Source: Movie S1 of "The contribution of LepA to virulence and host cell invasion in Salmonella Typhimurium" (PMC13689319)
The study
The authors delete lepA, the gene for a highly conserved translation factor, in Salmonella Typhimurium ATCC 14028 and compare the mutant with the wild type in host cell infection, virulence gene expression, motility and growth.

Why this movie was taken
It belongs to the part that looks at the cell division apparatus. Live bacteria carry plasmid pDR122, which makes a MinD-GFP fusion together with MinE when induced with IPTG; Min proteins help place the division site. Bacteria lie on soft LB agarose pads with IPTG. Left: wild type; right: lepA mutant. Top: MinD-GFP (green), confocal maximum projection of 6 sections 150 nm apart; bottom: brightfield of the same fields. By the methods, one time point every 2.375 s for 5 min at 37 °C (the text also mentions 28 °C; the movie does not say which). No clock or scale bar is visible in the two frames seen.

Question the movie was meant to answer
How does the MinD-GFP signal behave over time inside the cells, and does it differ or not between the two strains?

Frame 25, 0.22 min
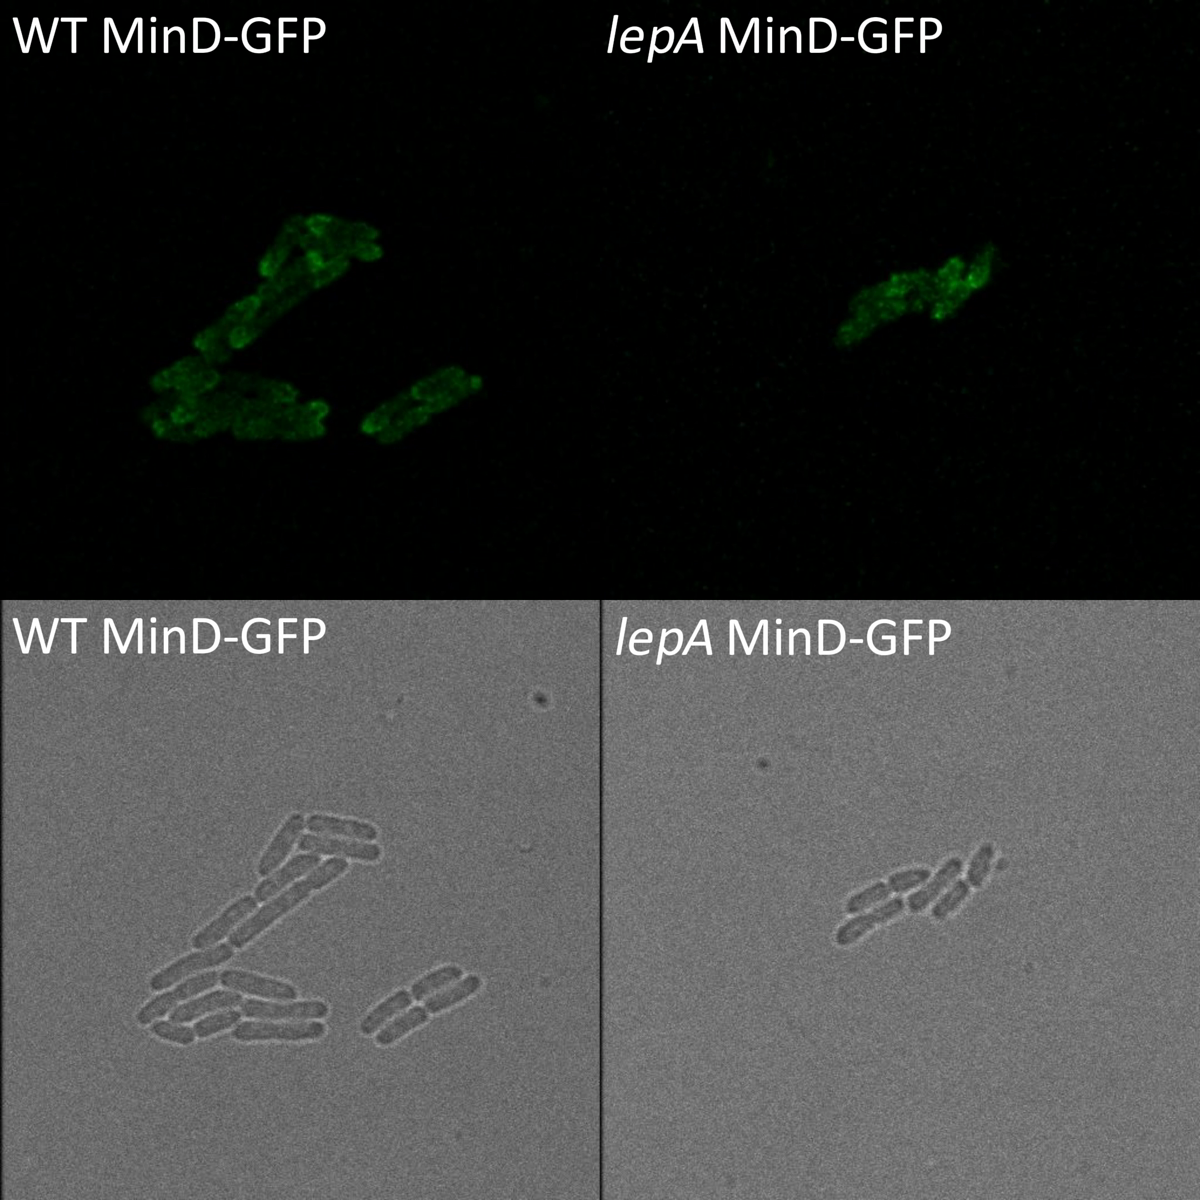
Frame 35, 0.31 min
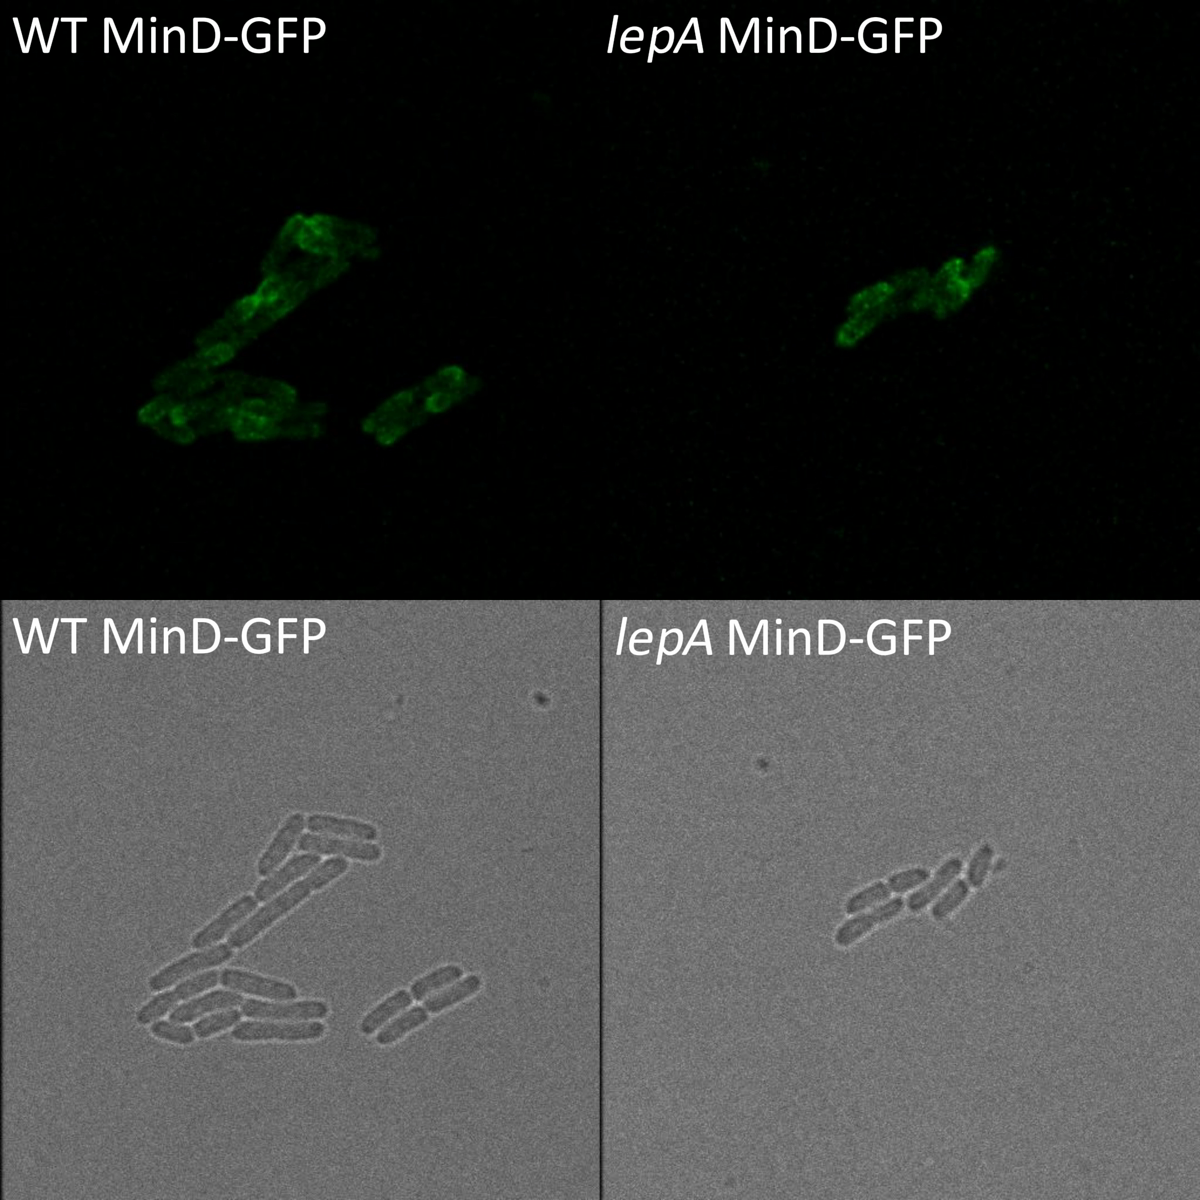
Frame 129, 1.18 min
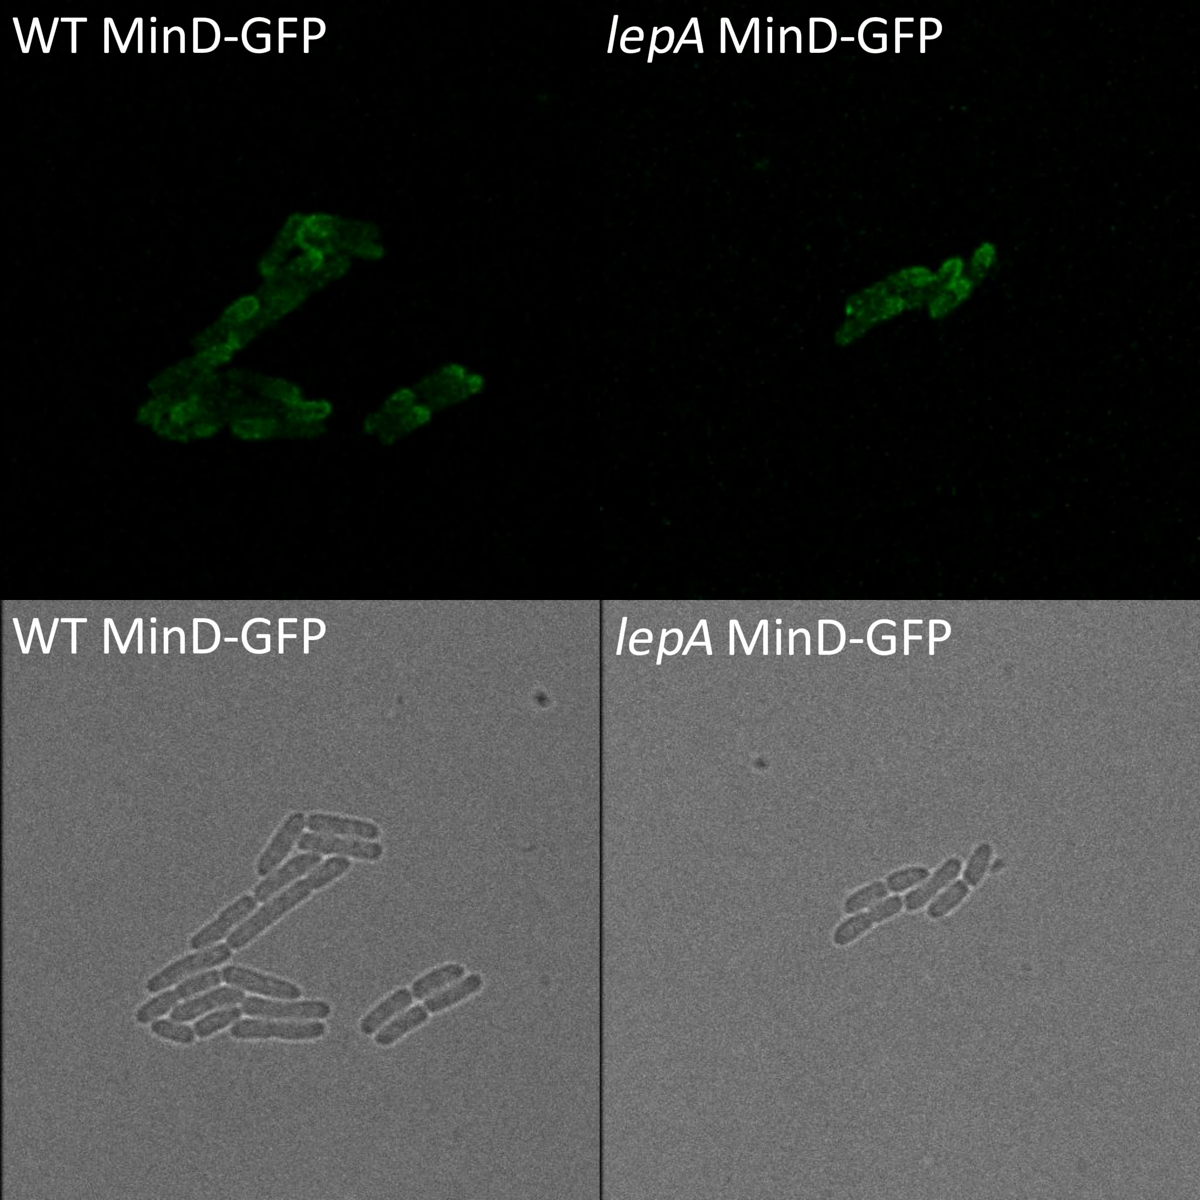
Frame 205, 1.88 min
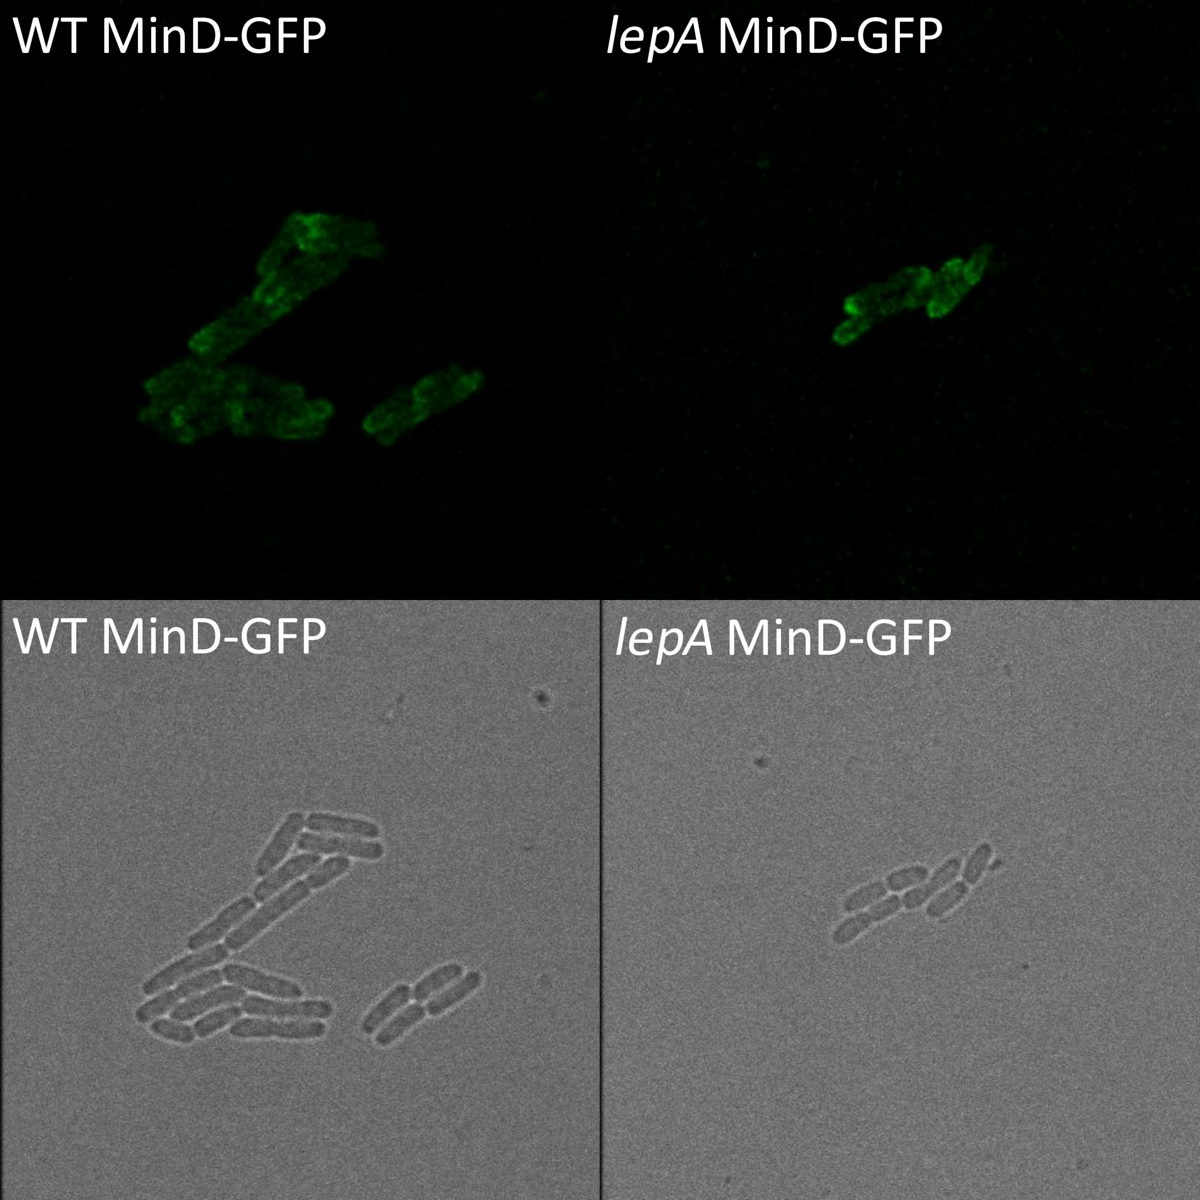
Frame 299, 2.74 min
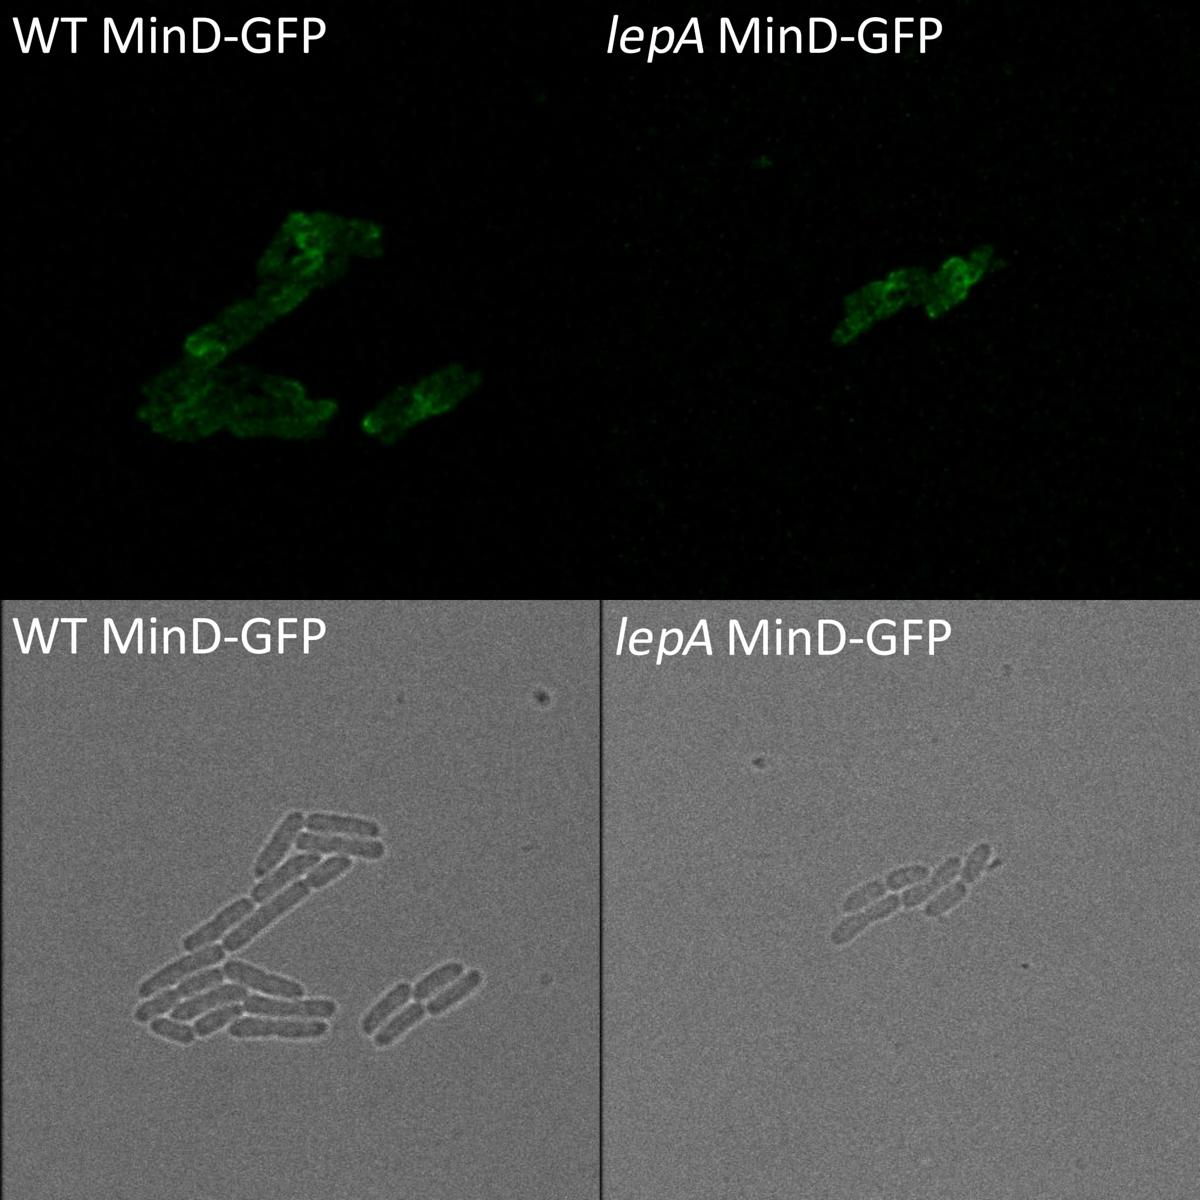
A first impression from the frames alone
The change from one oscillator to two looks gradual and starts at one daughter's far pole. Seen, in the successive notes: whole-cell swapping shrinks over about 45 s instead of stopping at once, the receiving cell first gathers MinD at its far pole, and then both outer poles carry caps together. A pair that had been in antiphase therefore briefly looks like mirror images. Inference: exchange through the septum may fall in a graded way, and each half forms its own cap before full sealing. Mirrored caps could help both daughters keep a similar share of MinD. Min reorganisation near septum closure is established in E. coli; whether one daughter usually leads, and whether the mirrored phase recurs, is not shown by one pair.

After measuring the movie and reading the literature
Dividing cell's MinD swapping fades before daughters separate
In one dividing Salmonella cell, a protein that swaps between the two halves does so less and less over about two to three cycles until each half runs its own rhythm, with one half starting about a cycle before the other; one wild-type cell begins the same change but does not finish it in the movie.

Min proteins normally move from pole to pole of a rod-shaped cell. At division, one shared oscillation must become two. The first reader saw this in one lepA pair and called it gradual, led by one daughter and briefly mirror-imaged.

What cannot be tested comes first. There is no septal marker, no bleaching and no second movie, so sealing itself is inferred. Only 1 of 17 measured pairs completes the change, and one more begins it.

The pixels confirm most of the description. In the upper-left mutant pair MinD-GFP first swaps between halves, each losing about half its signal as the other gains. Exchange per 20 s then falls from 0.75 to 0.26 and on to about 0.15, close to the three pairs already split. Its largest 60 s fall is 0.42, against at most 0.20 in 11 steady pairs. Summed signal is steady, so bleaching does not explain it. The decay lasts about 40-65 s, but a step fits almost as well and the images were processed over five frames, so gradual loss is favoured, not proven.

The start is staggered. The right half caps its far pole at 69 s, the left at 92 s, in all 40 redrawn lines. That shows the measurement is robust, not that daughters usually behave so.

The mirrored phase is the weak part. Outer caps overlap to the end rather than briefly, and until about 250 s they are nearly a quarter cycle apart. The lag then closes, as two free oscillators of similar period might do (inference). Three split wild-type pairs show no common phase.

A wild-type cell supports the general sequence: exchange falls from 0.44 to 0.20 after 220 s and its short half starts its own swing from the far pole at about 248 s. It does not finish, and it cannot show which half leads because the long half already oscillated internally. So lepA is probably not needed. A benefit for equal sharing gains little support: the halves were near equal beforehand and least equal during the change.

The source text gives only mean period and intensity; Supp Fig S7 was not available. In E. coli the change is established: PMC4446092, opened, describes midcell antinodes, growing symmetry and a second-order mode at closure, crediting Juarez and Margolin 2010, which is closed. What remains is one complete Salmonella example with its timing and a staggered start. Imaging many divisions faster, with a membrane marker and half-cell bleaching, would settle cause and leader.

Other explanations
1. Abrupt switch blurred by processing (dynamic signal enhancement over 5 frames, about 12 s): about 30%. For: step model nearly as good; W2b falls by half within about 40 s. Against: intermediate swings in D-E over about three cycles.
2. Two-node pattern change before full sealing, caused by a narrow neck: cannot be separated from sealing; it is a variant of the main explanation, predicted in PMC4446092.
3. Separate cells throughout, merely in antiphase: about 3%. Against: each half loses about half its signal as the other gains until 83 s; 0 of 3 split pairs do this.
4. Drift, focus or bleaching: about 3%. Brightfield defocuses, but summed GFP stays at 37-44 and 11 pairs keep swapping.
5. lepA-specific: about 5%. One wild-type cell begins the same change, but none completes it.
6. Lasting coupling of daughters: about 10%. Against: lag drifts from about +5 to -2 s with fitted periods 19.7 and 19.1 s. One pair only.

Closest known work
PMC4446092 (opened) is the nearest opened: E. coli Min model with dividing cells. Same: MinD antinodes beside the septum, exchange becoming more symmetric with constriction, second-order mode around closure, near-equal partition; credits the experiment to Juarez and Margolin 2010. Differs: E. coli and simulation; the passages read give no staggered start of the daughters.
PMC2916429 (Juarez and Margolin 2010, not open): probable direct precedent, known here only by citation; may already show the graded and staggered change.
PMC3049411 (Di Ventura and Sourjik 2011, not open) and PMC2851992 (Fischer-Friedrich 2010, not open): cited for constriction-induced second-order mode and patterning through division.
PMC11613459 (opened): E. coli mother-daughter MinD at 12 s frames; no resolved switch in the passages read. PMC3854456, PMC4923923 (opened at key words): no division switch found there.
One Salmonella search found no Min division imaging.
Left as new: one complete instance in Salmonella, with its timing and a staggered start.

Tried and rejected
First crop cut off the cells. Pairs P1 and P3 were candidates but keep full exchange (0.36-0.46). 'Briefly mirrored': rejected, the phase persists and is mostly a quarter cycle apart. Mirrored daughters as a rule: not supported in 3 split wild-type pairs (W6 near 180 degrees most of the time, W10 45-115, W11 wandering). Strict step: not excluded. Repeat of a leading daughter in W2b: not measurable. Late exchange in D-E does not reach zero (peak-to-peak 0.27 over all of 125-300 s; one 20 s window of 0.26); split W10 shows 0.12-0.23, so this may be geometry or slight leakage. E. coli papers: checks were wrong ids; 19, 32, 33 closed.

